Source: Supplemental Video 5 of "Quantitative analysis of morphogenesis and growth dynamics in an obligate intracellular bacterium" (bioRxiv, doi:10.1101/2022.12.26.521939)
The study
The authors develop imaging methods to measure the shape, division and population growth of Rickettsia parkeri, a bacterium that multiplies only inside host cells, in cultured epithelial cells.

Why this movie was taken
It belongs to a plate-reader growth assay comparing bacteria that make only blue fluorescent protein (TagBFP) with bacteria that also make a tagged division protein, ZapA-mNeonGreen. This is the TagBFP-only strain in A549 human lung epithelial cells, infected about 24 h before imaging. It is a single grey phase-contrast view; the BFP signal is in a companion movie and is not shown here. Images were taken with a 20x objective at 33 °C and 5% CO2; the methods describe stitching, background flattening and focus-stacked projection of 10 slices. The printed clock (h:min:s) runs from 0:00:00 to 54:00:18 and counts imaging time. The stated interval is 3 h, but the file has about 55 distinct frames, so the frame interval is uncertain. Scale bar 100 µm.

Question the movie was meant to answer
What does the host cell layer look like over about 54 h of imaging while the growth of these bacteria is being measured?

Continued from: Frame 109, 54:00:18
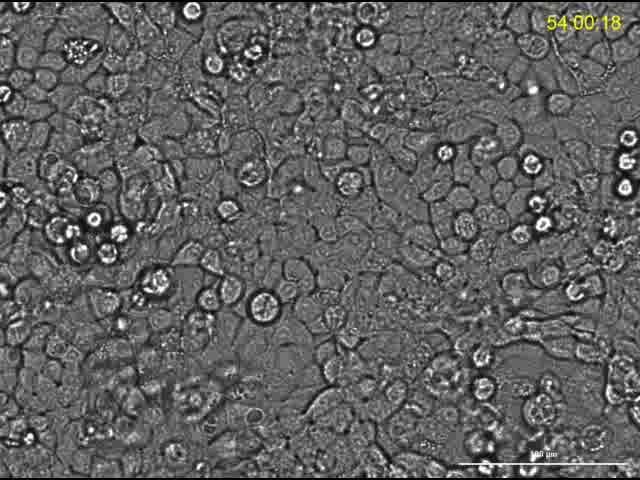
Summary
A549 lung cells form a joined sheet that supplies the cytosol *R. parkeri* needs to multiply. In other work, the bacteria enter neighbouring cells through engulfed membrane protrusions without first lysing their host (PMC11796396), so an intact layer can still be infected. At 0 h (about 24 h after infection), the sheet was nearly confluent, with one highly refractile round cell and a gap at its lower edge. Through 24 h, cells rounded, shrank or left singly; one showed parallel, anaphase-like bars at 6 h. From 27 h, rounding cells clustered at the left, and at 30-33 h pale spheres filled part of the gap. Some round pairs and banded cells suggested division, although several such readings later weakened. Compact bodies and refractile grains then accumulated, fitting apoptotic fragmentation. Coarse granular patches, seen once at 18 h and repeatedly from 39 h, suggest leaky dead cells or settled fragments. At 54 h, rounded or granular material covered roughly a third of the field, and many of the remaining joined cells had become domed with thick dark seams. No spreading front of lysis appeared.

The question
The movie answers the question partly. The host layer stays mostly joined for 54 h while rounded, shrunken and fragmented cells accumulate, most steeply after about 27 h. The 0:00:00 frame shows the near-continuous sheet; 18:00:08 shows isolated rounding; 33:00:12 and 45:00:15 show growing clusters, grains and patches; 54:00:18 shows many remnants among domed, joined cells. Host loss is therefore a plausible influence on late growth measurements, but this layer does not collapse. By contrast, the paper's single field of the ZapA-mNeonGreen strain is almost covered by rounded and granular cells by 48-54 h, so host state may differ between wells being compared. The companion BFP movie brightens through the later hours, when host damage also rises, but its features could not be matched to this field, so it does not show which cells were infected. Compression limits frame comparisons, and without an uninfected control the movie cannot show whether infection caused the deaths.

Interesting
First, rounded and dying cells were most abundant at the left from about 36 to 45 h, but by 54 h the right was nearly as affected. Damage could have started near an infection focus and then become general, although crowding or settled remnants could cluster too (low to moderate confidence). Imaging BFP and phase in the same registered field with a caspase reporter, against uninfected wells, would test this.

Second, one cell rounded with a plate-like band at 39 h, stayed round and became ragged by 48 h. It may have stalled in mitosis and died, whereas the anaphase-like cell at 6 h suggests that earlier division could proceed. Identity across 3 h steps is uncertain (low confidence). Histone-labelled hosts imaged every few minutes, with and without bacteria, would show whether infection lengthens mitosis.

Third, the gap was never closed by its neighbours. Its outer edges drew apart by about 20 µm between 3 and 27 h; later, thin polygonal cells showed across its left half while the right lobe stayed apparently cell-free. Weak adhesion, rising tension in the sheet, impaired migration or a fluid-lifted blister could explain this (moderate confidence that it widened and persisted, low on cause). Membrane dye with confocal sections, adhesion markers and uninfected gaps would separate these possibilities.

